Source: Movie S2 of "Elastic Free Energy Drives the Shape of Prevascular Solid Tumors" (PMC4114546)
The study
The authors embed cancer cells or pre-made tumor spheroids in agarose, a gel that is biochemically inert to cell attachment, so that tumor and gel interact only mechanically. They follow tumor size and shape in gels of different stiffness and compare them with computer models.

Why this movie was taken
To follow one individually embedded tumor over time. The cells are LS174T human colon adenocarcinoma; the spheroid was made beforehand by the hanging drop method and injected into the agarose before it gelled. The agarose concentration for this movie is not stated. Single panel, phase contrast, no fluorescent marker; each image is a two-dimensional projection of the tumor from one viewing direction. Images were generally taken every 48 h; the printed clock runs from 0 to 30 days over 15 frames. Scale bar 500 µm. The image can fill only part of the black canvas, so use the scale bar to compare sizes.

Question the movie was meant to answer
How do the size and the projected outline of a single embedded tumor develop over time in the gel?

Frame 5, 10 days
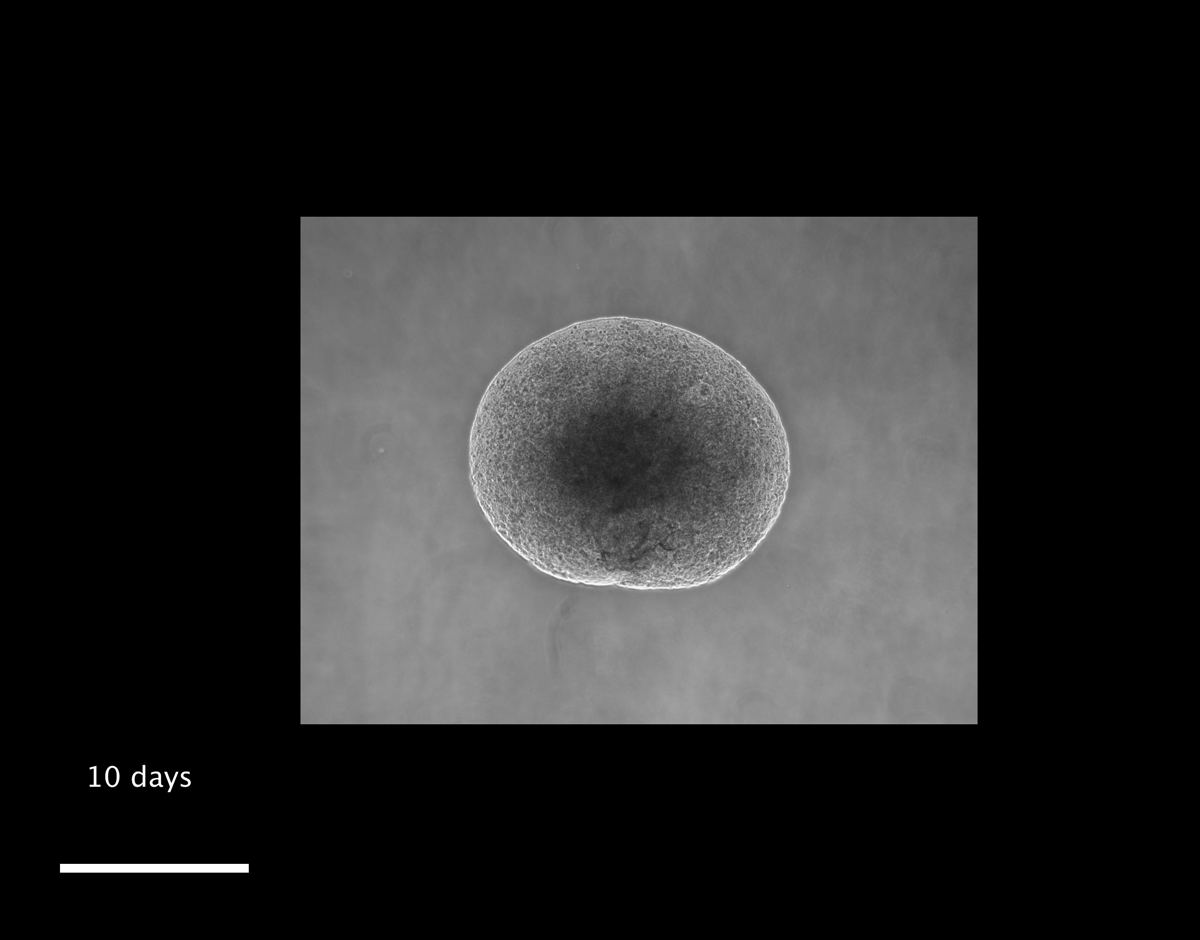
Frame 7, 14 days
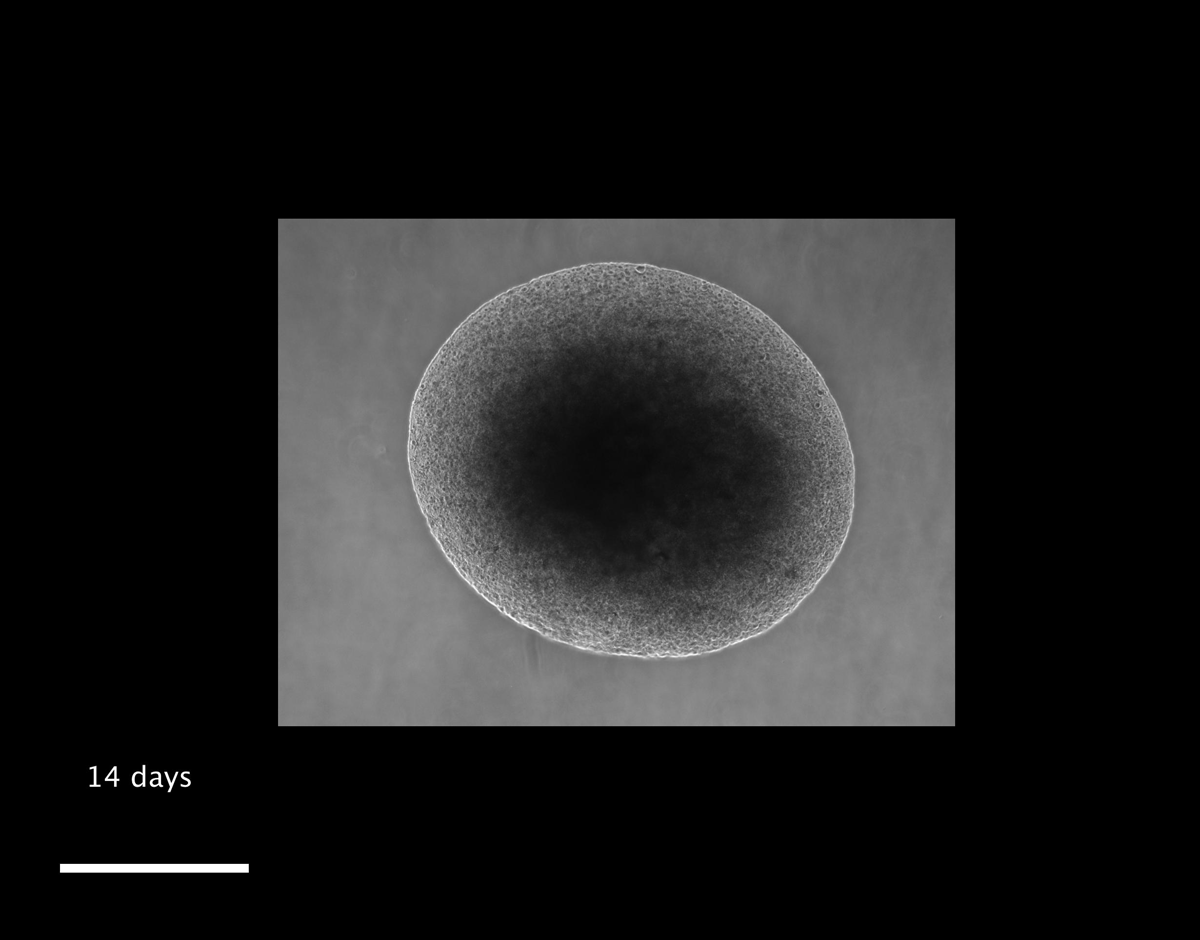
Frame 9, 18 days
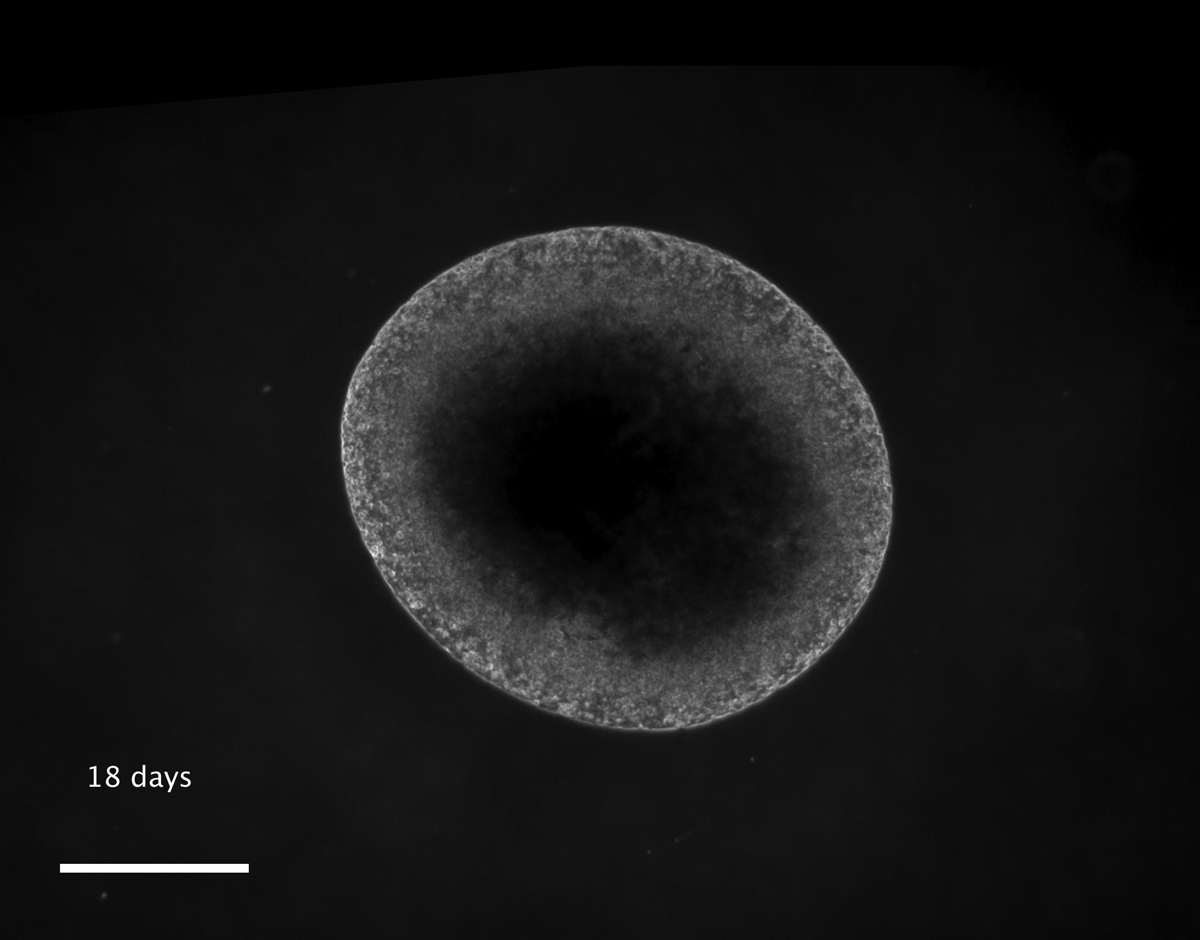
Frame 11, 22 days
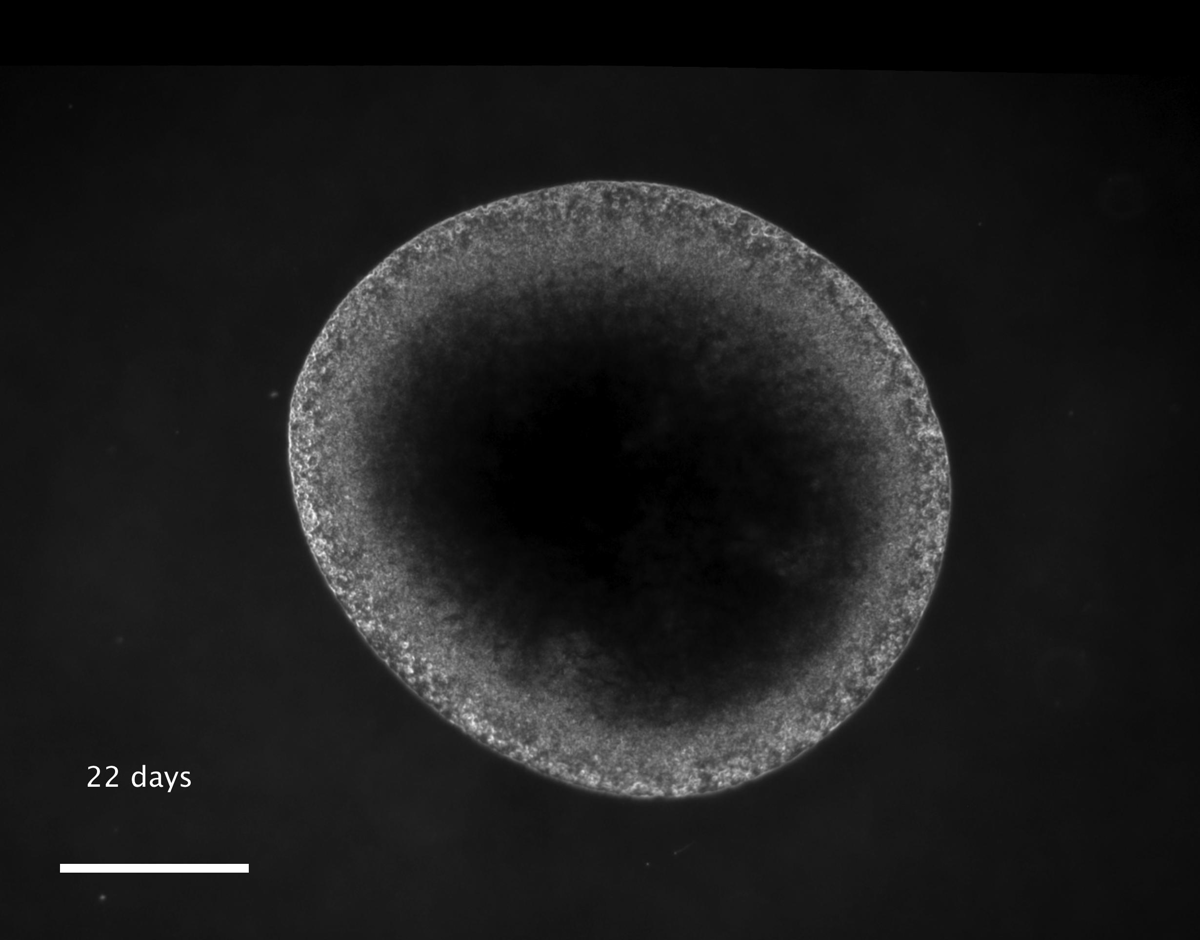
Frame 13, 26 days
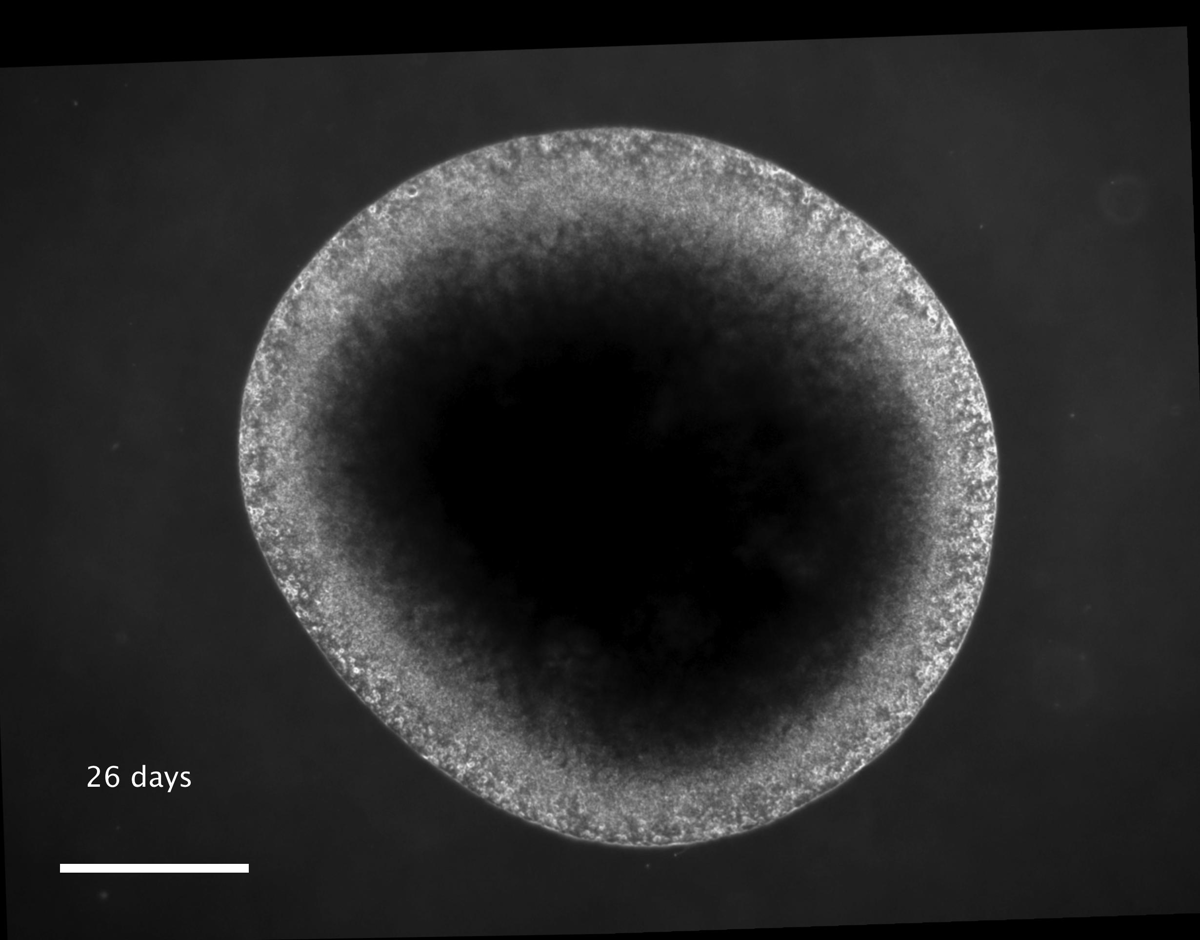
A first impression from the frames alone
The tumor front reaches and passes gel specks that hardly move. Successive specks in the front's path end up at or inside the projected outline, and my earlier measurements put their shifts at about 10 µm or less while the edge advanced 100 µm or more. Gel pushed radially outward in the plane of view should carry nearby specks with it. Tissue sliding into a flat crack that opens along the line of sight would leave them in place. The apparently round tumor could then be a lens or disc seen face-on, so diameter would overstate volume. The limit is depth: the specks may lie above or below the equator, where in-plane displacement is small.

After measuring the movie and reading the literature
Growing tumor passes gel specks without pushing them
In one tumor filmed from day 18 to 30, all nine gel specks that could be followed throughout stayed within 8 micrometres radially while the edge spread by almost half a millimetre, which fits tissue spreading into a flat split in the gel, but no side view of this tumor exists to prove it.

Three tests that the crack claim needs are missing: a side view of this tumor, the depth of the specks, and a prediction for intact gel around a flattened tumor. The first two are not in the data; the third was not run.

What is seen is firm. A tumor growing inside continuous gel must push the gel, and specks level with its edge should stay in front of it. Between days 18 and 30 the radius grew from 0.70 to 1.17 mm. Nine of nine specks followed throughout moved 0 to 8 um inward, where intact gel around a sphere predicts 127-240 um outward. Ten specks were lost at the edge. For nine of them the unmoved position is inside the outline in the next frame, two only marginally, and none reappears ahead. Before day 18 only one speck could be followed, less securely.

The first reader's doubt was depth. Seven of the ten overtaken specks are as sharp as the tumor edge, but five of the nine long-tracked ones are broad. Around a sphere, either kind would have to lie 1.2-3.3 mm off plane to stay so still. A sphere is therefore unlikely. An intact gel around a flattened tumor is less firmly excluded.

Movie S1 is the control: a lens seen from the side. Beside it, 15 of 17 and 16 of 17 specks move outward along the short axis in two frame pairs. Long-axis medians stay below 2 um while each tip advances 85-397 um. So the method detects gel motion, and that motion resembles a wedge opening a slit. Against this, the third pair shows only 2.9 um outward (9 of 12, not significant) although the tips advance most, a few specks move inward, and matching would have dropped pushes above 30 um.

That tumors are oblate, about 2.6 times wider than thick, and can look round is already in the source paper. The crack is different: the paper reports no tumor-associated cracks and models intact gel. Cheng and co-workers had already reported planar cracks around spheroids, with oblate spheroids inside. What is left as new is time-resolved evidence that the front passes unmoved specks. I did not see Figs S1 or S7, which bear on this.

Inferred: that this tumor is a lens (0.85) and that gel is split at its rim (0.7). Untested: whether the tumor drives the split or fills an older one. The claim covers one tumor face-on and one from the side.

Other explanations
- Specks above or below the equator of a near-sphere. FOR: 5 of 9 end-to-end specks and 3 of 10 overtaken ones (A, Q, U) are broad. AGAINST: 7 of 10 overtaken specks are 7-12 um wide when first measured, as sharp as the edge (12-19 um), and a shift under 10 um needs a height of 1.2-3.3 mm. Focus depth was not calibrated. About 0.07.
- Intact gel around an oblate tumor, with specks off its plane (the paper's elastic picture). FOR: smaller volume pushes less. AGAINST: sharp specks are overtaken. The matching prediction was not computed. About 0.15.
- Specks on the plate or optics, not in the gel. AGAINST: they move with the scene, and in S1 similar specks are displaced by growth. About 0.05.
- Registration hides motion. AGAINST: rigid and scaled fits agree. About 0.02.
- Tumor dissolves or infiltrates agarose. AGAINST: S1 flanks push gel away in 2 of 3 pairs. About 0.05.
- Pre-existing split from gelation or injection, filled later (a variant of the crack reading, not an alternative to it). FOR: the authors saw cracks right after gelation. AGAINST: no outline ahead of the tumor; tumor orientations are random while those cracks are described in the well plane. About 0.35, not excluded.

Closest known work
- PMC2645686 (Cheng 2009; opened for passages on cracks, oblate shape and displacement; figures, movies and supplements not viewed). Same: agarose fails under tension from growing spheroids, making planar micro-cracks, and spheroids inside cracks are oblate; beads map strain. Different: murine mammary cells grown from single cells. Left as new: following specks over days and finding that the front passes them unmoved, in a different cell line.
- PMC4114546 (source, opened in part). Same tumors and oblate shape; reports no tumor-linked cracks and models a continuous gel.
- PMC11538219 (macrophage spheroids 2024; passages opened). Models a microcrack for discoid spheroids in 2% agarose and says crack formation was not directly observed.
- Other search hits were judged from title and opening only; closed-access papers were not searchable.

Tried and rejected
- Background texture in frames 3-8: correlations too low; one speck used.
- First segmentation of S1 failed, replaced by ray-based outlines. The frame 15 outline fails near the tips; displacements do not use it.
- S1 frames 12 to 13: no consistent matches, apparently a different focal plane. So one of four consecutive pairs could not be tested.
- S1 frames 14 to 15: outward motion not significant.
- Magnification from image borders: inconclusive, frames are cropped and rotated.
- Change in speck blur as a sign of motion along the line of sight: no clear trend, so the opening along the line of sight predicted for S2 was not detected.
- Thickness of the S2 tumor: not measurable from this view.
- Intact gel around an oblate tumor: not modelled.

